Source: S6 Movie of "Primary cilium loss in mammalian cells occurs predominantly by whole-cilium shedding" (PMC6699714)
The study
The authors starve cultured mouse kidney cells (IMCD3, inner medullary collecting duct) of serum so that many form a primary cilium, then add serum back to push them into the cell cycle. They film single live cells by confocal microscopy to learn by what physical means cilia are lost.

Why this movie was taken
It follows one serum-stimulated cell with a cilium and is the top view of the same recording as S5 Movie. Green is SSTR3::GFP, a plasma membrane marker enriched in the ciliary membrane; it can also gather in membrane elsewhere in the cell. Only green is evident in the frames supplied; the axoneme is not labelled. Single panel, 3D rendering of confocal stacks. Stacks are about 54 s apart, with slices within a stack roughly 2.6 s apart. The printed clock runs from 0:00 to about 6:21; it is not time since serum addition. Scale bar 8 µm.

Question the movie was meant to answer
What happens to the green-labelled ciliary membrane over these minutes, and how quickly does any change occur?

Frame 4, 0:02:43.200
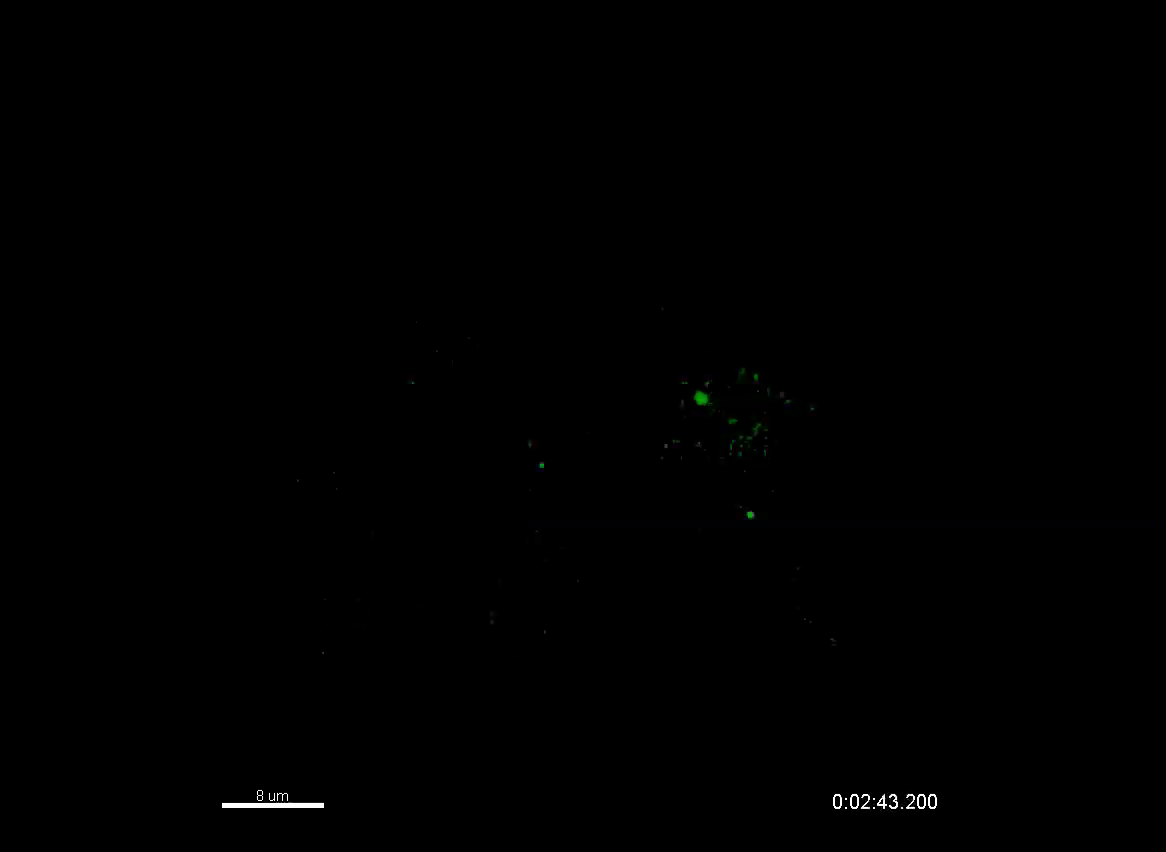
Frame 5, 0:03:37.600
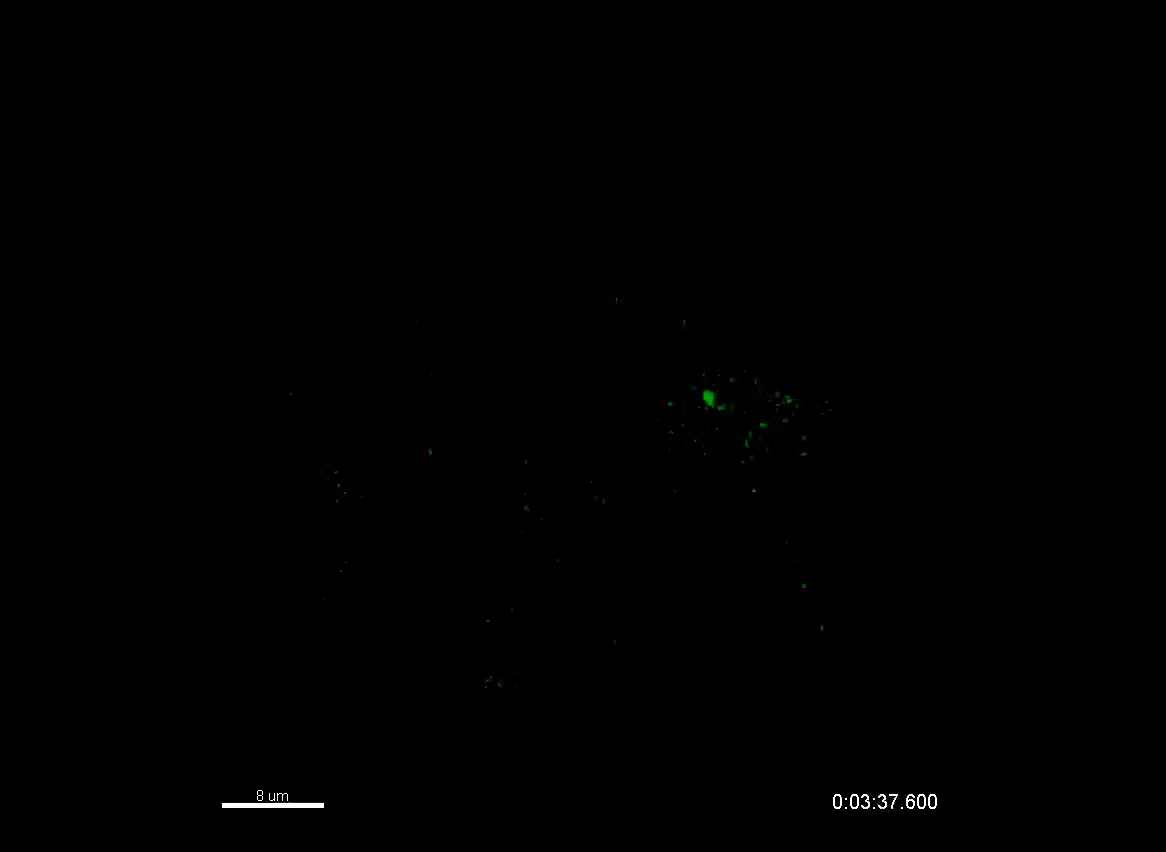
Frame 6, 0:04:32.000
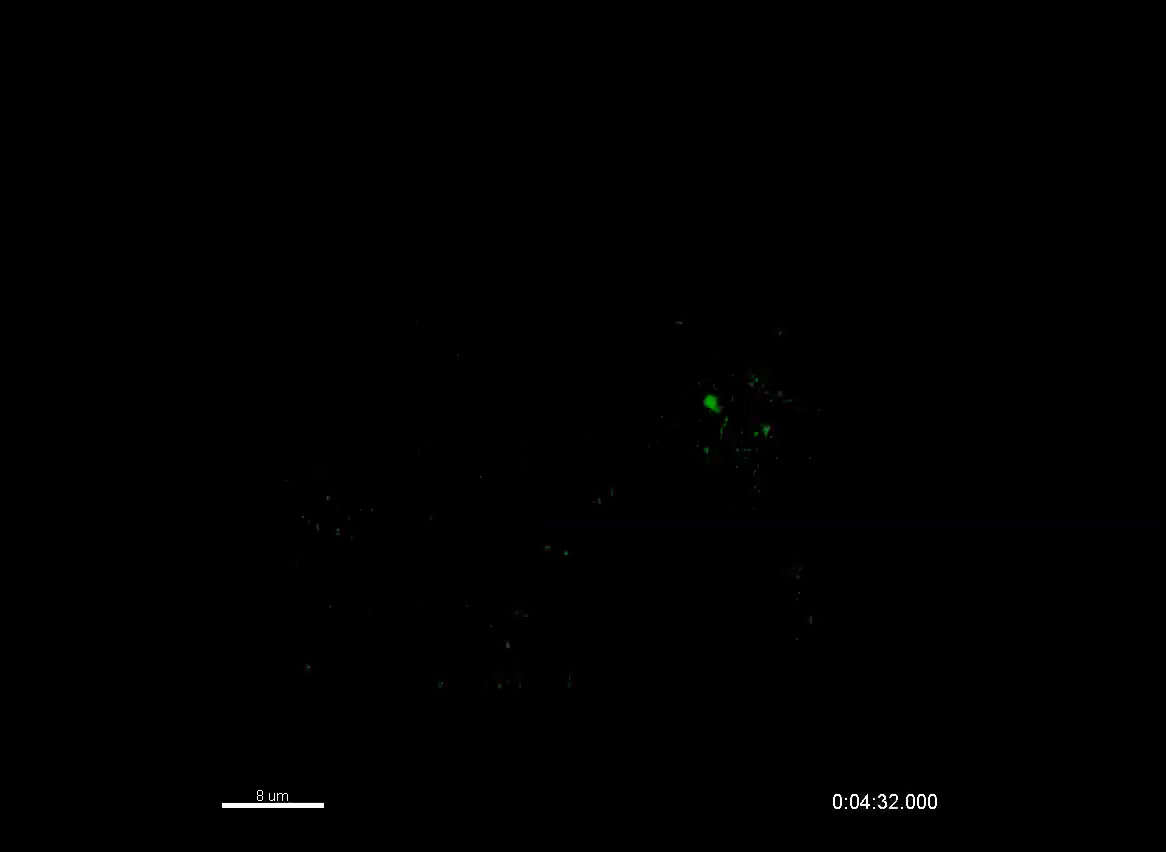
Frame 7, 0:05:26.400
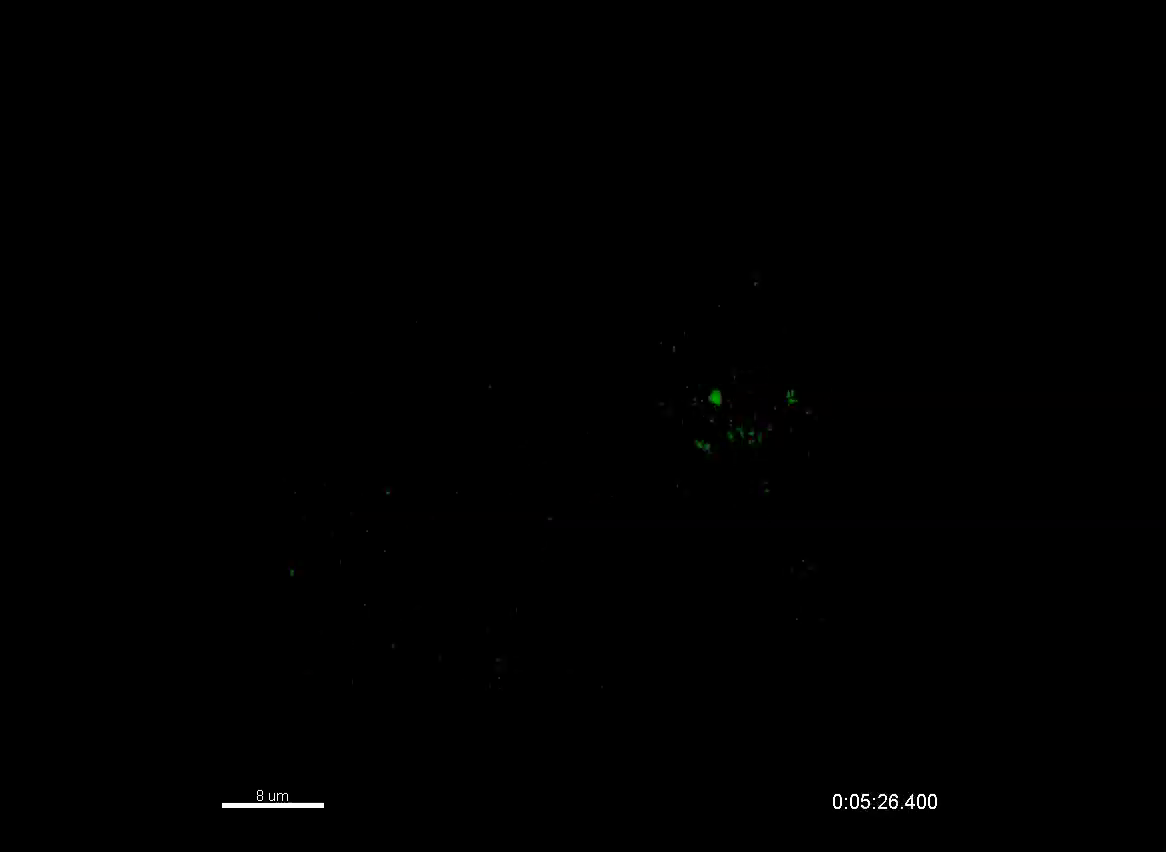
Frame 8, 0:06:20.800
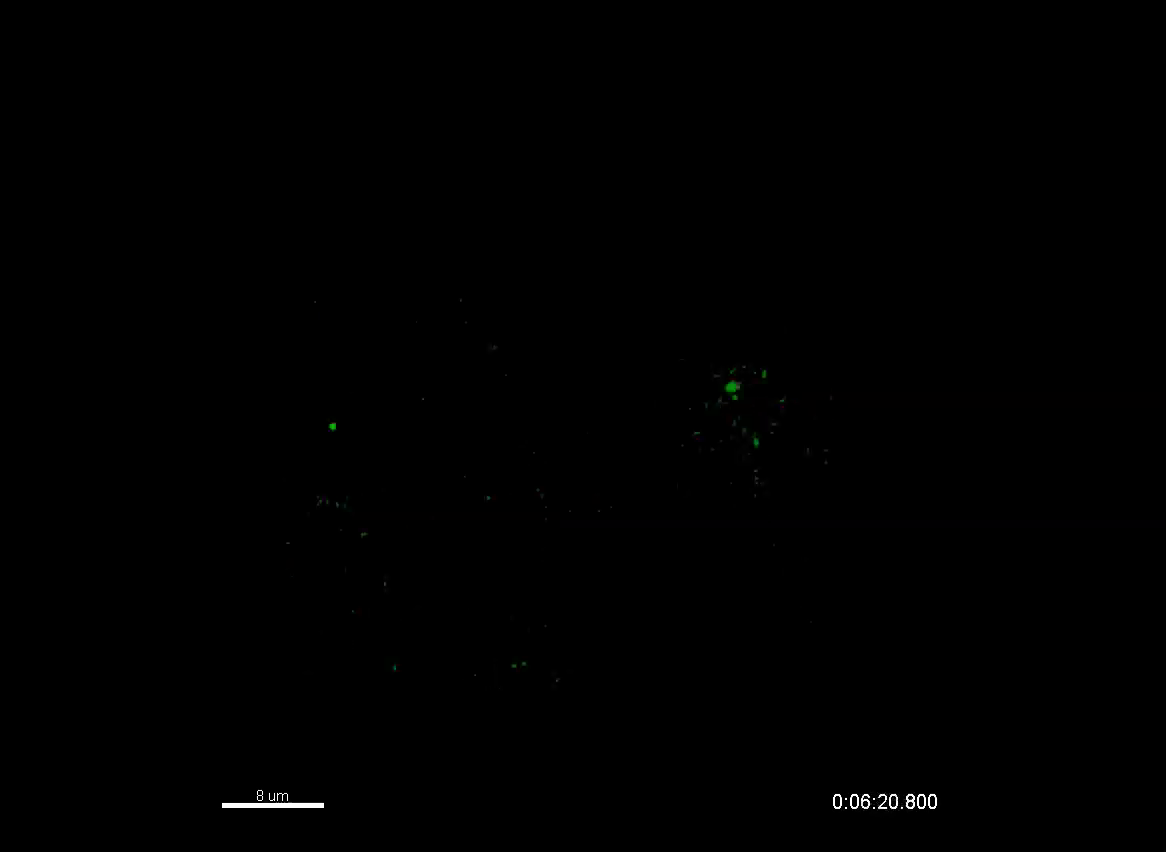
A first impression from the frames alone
Cilium shifts at its base, not only its tip, one stack before it is lost. The patch moves about 1.5 µm between 5:26 and 6:20, two to three times any earlier shift. My notes on the side view record the lower visible end moving about as far as the tip and rising slightly, while the puncta below stay put. A cilium pivoting on a fixed base would move mostly at its tip, and whole-cell movement would carry the puncta along. A loosened attachment is therefore a reasonable inference. Movement of an intact basal body, or a membrane tether letting the cilium slide before it breaks, would also fit. If the attachment had loosened, release would have a detectable precursor and would not be a single instantaneous cut.

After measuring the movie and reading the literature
Cilium shifts sideways just before being shed
In one cell, the whole visible cilium, base included, moved about 1.5 micrometres sideways in the last stack before it was shed, but attached cilia in the same paper sometimes move as far, so this single shift is not evidence of loosening.

What cannot be tested comes first: this recording has no centriole label, so whether the cilium left its basal body is unknown. It is one cell and one loss event.

A serum-stimulated kidney cell carries a short cilium, a compact green patch from above and an upright shaft about 2.5 um tall from the side. For seven stacks it moves only 0.2-0.6 um per 54 s. Between clock 5:26 and 6:20 it moves 1.48 um in the top view, 2.4 times any earlier step and independent of threshold. In the side view the lower end moves 1.58 um and the tip 1.83 um, so the movement is nearly rigid. In the next stack the body is free and drifting. The first reader's core observation stands.

Two supporting points fail. The rise of the base, about 0.3 um, is below the 0.5 um slice step. The puncta are no fixed landmark: their mean moved 1.1 um in x with an error near 0.9 um, so movement of the cell beneath is not excluded.

Loosening predicts that large base shifts are special to cilia about to be lost. They are not: attached cilia shift by 1.5 um or more in 6 of 477 intervals in S1 and 6 of 173 in S4, with S2 adding at most a few. In 8 of the 9 such steps where the red centrosome marker could be measured it moved the same way by over 1 um. Against this reading, the search window favours co-movement, one S1 step and three slightly smaller S4 steps moved the base without the marker, and such shifts are rare, so the timing remains mildly surprising. Conversely, 0 of 2 other instant losses (S3, S4) had an unusual last base step; the gap did not widen in S4, and S3 tracking is too poor to say. At 46-90 s spacing, a brief precursor could be missed.

The source text reports release in under 54 s; Fig 3A starts too late to show the shift. S3 Fig, after dibucaine, shows a leaning cilium slightly off its red spot just before loss, the only outside hint of loosening, by eye in one cell. Basal body motion in attached cilia is already modelled (PMC7105448).

Conclusion: a real shift in one cell, most simply ordinary movement of cilium with its anchor that fell in the last stack. Loosening is neither excluded nor supported.

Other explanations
1. Loosened or partly severed attachment (about 20%). For: timing; near-rigid translation; S3 Fig A (dibucaine) at 0:16:00, last panel with a cilium, shows it leaning with its base slightly off the red spot, unlike 0:15:50 (by eye, 1 cell, other trigger). The S4 steps where the base moved without red show that base and marker can part by the tracker, but they came more than an hour before loss. Against: last base steps in S3 and S4 are about 0.75 and 0.55 um, not outliers (p95 0.82 and 1.33). S4 last three base-red gaps 0.56, 0.45, 0.46 um (median 0.53). S3 gaps 0.63, 0.54, 0.56 um (median 0.50, p95 0.63): slightly high and poorly tracked, so weak evidence. A free body moves >1 um per 2.6 s slice, while in frame 8 the slices still stack into one upright shaft, so it was still held or had barely moved.
2. Whole-cell or cortex movement, stage or autofocus drift alone (about 12%). For: puncta mean moved +1.1 um in x. Against: error of that difference is about 0.9 um and y did not follow.
3. Acquisition or rendering artefact (about 8%): slices are 2.6 s apart, so a swaying short cilium may look translated. Against: lateral shift is 19-20 px, in two views and at three thresholds.

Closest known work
Nearest opened: PMC7105448 (keyword passages): models primary cilia with actomyosin-driven stochastic basal body motion and a base neither free, clamped nor hinged. Same: the base of an attached cilium moves. Differs: optical trap, no shedding. 
PMC6699714 (source, opened): the same event; reports fast shedding, not the prior base shift. 
Abstract only: PMC3555858, cilia under flow bend, rotate rigidly or hinge; PMC6219037, distal tip excision in glioma cilia; PMC7368097, polycystins and deciliation. 
What is left as new: one measured 1.5 um shift in the stack before one shedding event.

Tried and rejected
Puncta as a fixed reference: error about 0.6 um per frame. Image-correlation drift: script crashed, not rerun. Rise as lift-off: below slice step and part of a slow drift. Gap opening before loss: not seen in S4; S3 unreliable because several red bodies confuse the tracker. In a check the S2 scale was wrong (5 instead of 10 um bar); corrected in a check. My first version called S2 a 46 s series; the kept frames are about 92 s apart and two of its large steps are after loss.

